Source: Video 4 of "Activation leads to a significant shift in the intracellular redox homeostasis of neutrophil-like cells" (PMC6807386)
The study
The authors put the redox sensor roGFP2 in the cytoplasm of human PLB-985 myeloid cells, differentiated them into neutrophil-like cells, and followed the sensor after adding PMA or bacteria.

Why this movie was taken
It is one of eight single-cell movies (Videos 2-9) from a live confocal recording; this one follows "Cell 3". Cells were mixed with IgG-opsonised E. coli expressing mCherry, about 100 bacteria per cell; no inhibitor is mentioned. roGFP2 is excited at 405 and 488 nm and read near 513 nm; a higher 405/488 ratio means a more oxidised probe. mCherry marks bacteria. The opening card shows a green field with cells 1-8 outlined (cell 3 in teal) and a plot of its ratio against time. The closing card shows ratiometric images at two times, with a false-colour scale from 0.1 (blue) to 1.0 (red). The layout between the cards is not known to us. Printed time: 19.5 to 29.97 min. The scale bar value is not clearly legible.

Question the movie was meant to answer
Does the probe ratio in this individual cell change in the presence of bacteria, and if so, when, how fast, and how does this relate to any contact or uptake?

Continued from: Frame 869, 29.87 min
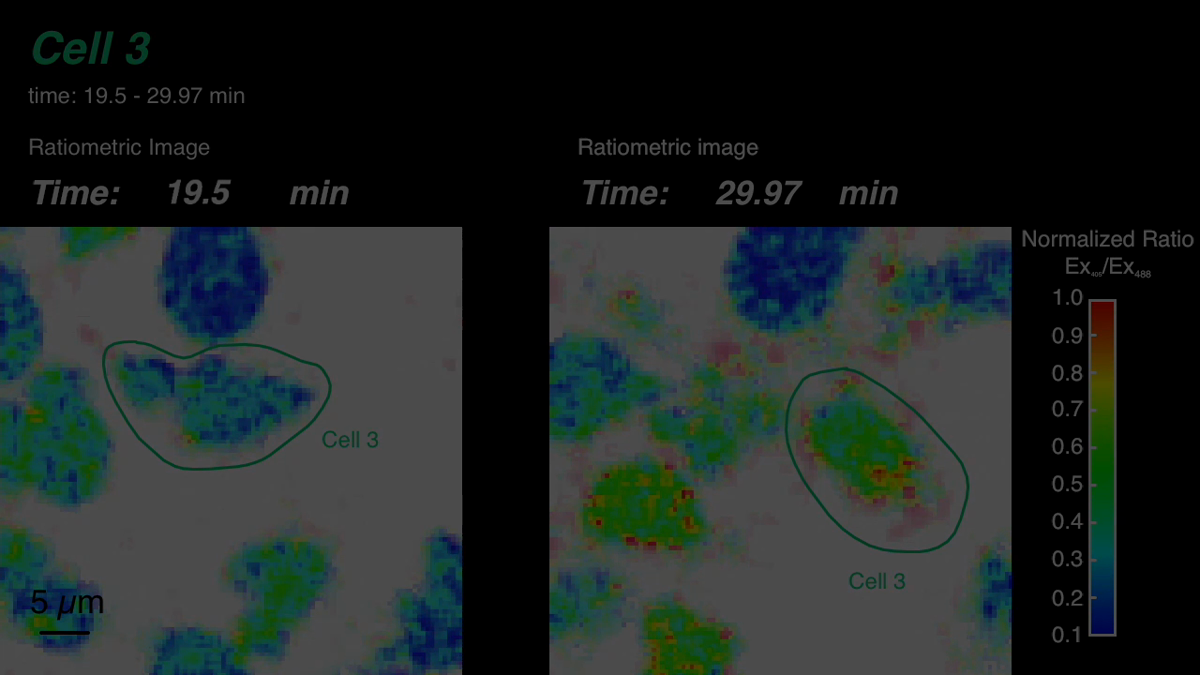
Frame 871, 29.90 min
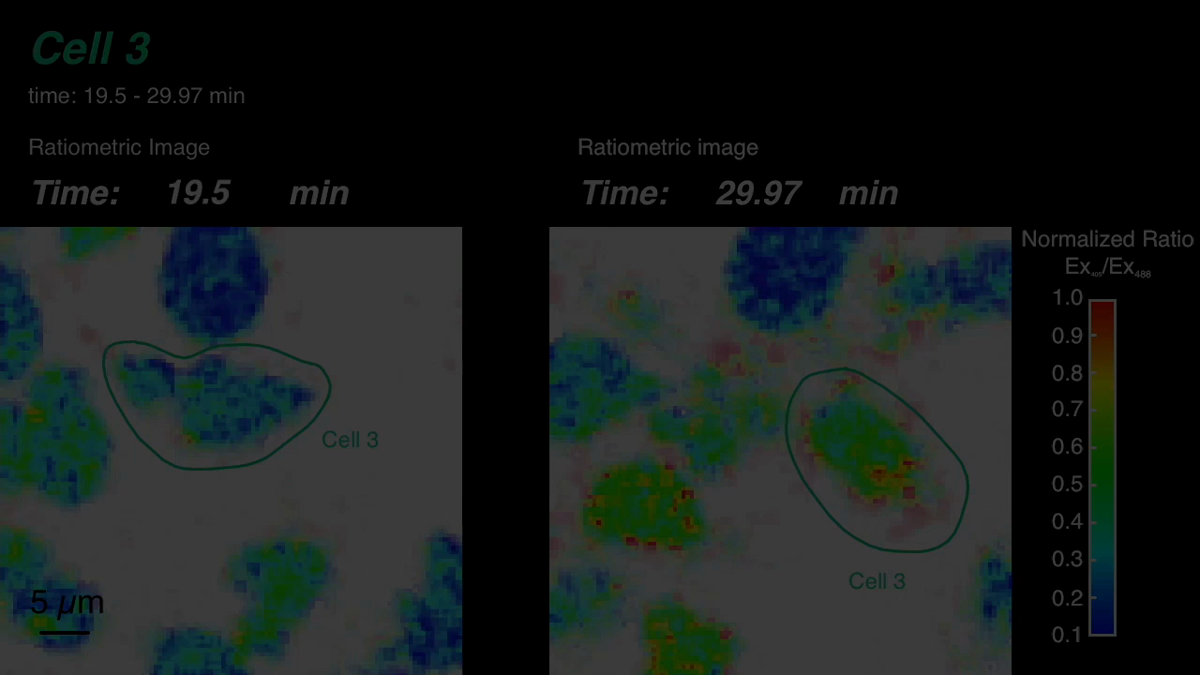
Cell 3 does not change here. The card's two fixed time points are only dimming further, so its cytosolic roGFP2 still reads about 0.3 at 19.5 min and about 0.5 at 29.97 min.

The end image does put cell 3 in context. Two other cells below and beside it read about 0.63 across their bodies, a level no whole cell shows in the start image, while the round neighbour stays near 0.2 and the elongated one mostly near 0.25. The companion full-field recording agrees: about one cell in ten reads above 0.45 at 19.5 min and nearly half do by 29 min. Cells therefore differ in whether or when they oxidise, rather than sharing one uniform shift. This would fit each cell crossing its own balance point, where oxidant production, probably by NOX2, exceeds glutathione-dependent reduction. Cells moving in and out of focus prevent matching every neighbour between the two times, and neither uptake nor oxidant source is resolved.

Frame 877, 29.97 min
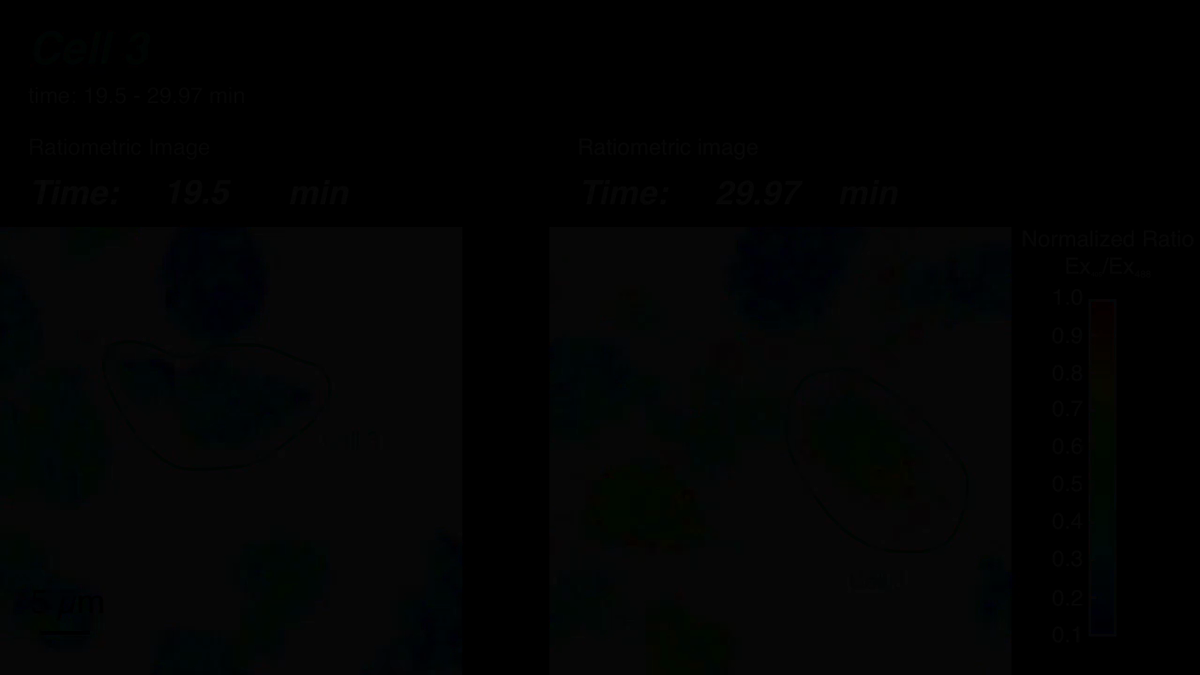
Cell 3 does not change here. The card fades almost to black over the same two time points, so the darkening is not a redox shift, and the movie ends with its cytosol still oxidised and no recovery seen.

The ratio scale needs a limit: a mid-range ratio does not mean that about half the probe is oxidised. As roGFP2 forms its disulfide, its 488 nm-excited emission falls, so the ratio rises slowly at first and steeply later (calibration formula in PMC10344953). At about 0.5 more of the pool could be oxidised than the scale suggests, and even the starting 0.3 may already hide a sizeable oxidised share, depending on how the authors normalised it.

For this cell, the ratio held near 0.3 until about 27 min despite nearby or touching bacteria, then rose throughout its body over the remaining three minutes. Delayed phagosomal NOX2 activity that overtakes glutathione-dependent reduction is a probable cause, but neither uptake nor oxidant source was resolved.

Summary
Neutrophil-like cells bind IgG-coated bacteria through Fcγ receptors. In neutrophils, this signalling activates NOX2 at phagosomes, and the resulting H2O2 can enter the cytosol, where it oxidises roGFP2, largely through glutathione, although HOCl can oxidise the probe directly (PMC5839695). NADPH-fed reduction opposes this.

Cell 3's ratio held near 0.30 from 19.5 to about 27 min, although mCherry bacteria lay near or over it from the start. That was probably not a resting state: in the companion full-field recording most cells read about 0.16 just after mixing and about 0.33 by 19.5 min. Cell 3 kept changing shape and crawling back and forth, probably through actin remodelling, though focus shifts exaggerated some changes. From about 26.9 to 27.9 min its distal end met a bacterial cluster, and an mCherry patch then stayed inside that end. The ratio lifted from about 27.0–27.3 min and reached about 0.5 by 29.58 min, in parts far from bacteria as well as near them. The cell was still oxidised at 29.97 min. Oxidant production had probably overtaken reduction. The round neighbour stayed near 0.17–0.20, so the shift was not field-wide.

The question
Partly answered. The ratio change is clear: it starts near 27 min and climbs at about 0.08 per min in the ratio images, against a fitted 0.054 per min in the authors' plot, and the closing card confirms the difference between 19.5 and 29.97 min. The relation to bacteria is not clear. Specks overlapped cell 3 early, as strongly near 20.4 and 21.9 min as at 26 min, and a fresh cluster met its distal end as the rise began, so no single lag can be given. No cup or sealed phagosome was resolved. Bacterial contact preceded and accompanied oxidation; neither uptake as its trigger nor NOX2 as its source was tested here.

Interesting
1. The round neighbour stays reduced although probable bacteria lie along its margin at the end. In the full-field recording what is probably the same cell still reads about 0.2 near 58 min, when most others have oxidised. It could lack productive receptor engagement or NOX2, or have stronger glutathione reduction. The difference is fairly certain, its cause unknown. Staining for gp91phox and Fcγ receptors after imaging, and adding a calibrated H2O2 dose, would test these.

2. Cell 3's bacteria-bearing end reads about 0.62, with patches of 0.7–0.9, against about 0.49 elsewhere. This could be local oxidant, but I favour bacterial signal, because soluble roGFP2 mixes quickly, tinted spots also mark bacteria outside cells, and pixels beside bacteria read high even before the rise. Cells without roGFP2, a redox-insensitive cysteine mutant and a membrane-marked phagosome would separate these.

3. A new bacterial contact and the onset of oxidation almost coincide near 27 min. In PLB-985 cells NOX2 built up on phagosomes within about 1 min after they sealed (PMC7751761), so this contact may be too late to have started the rise, and an earlier, unseen uptake may have done so. I am unsure, since this is one cell in one focal plane. Three-dimensional imaging with a phagosome-closure marker, with and without a NOX2 inhibitor, would decide.

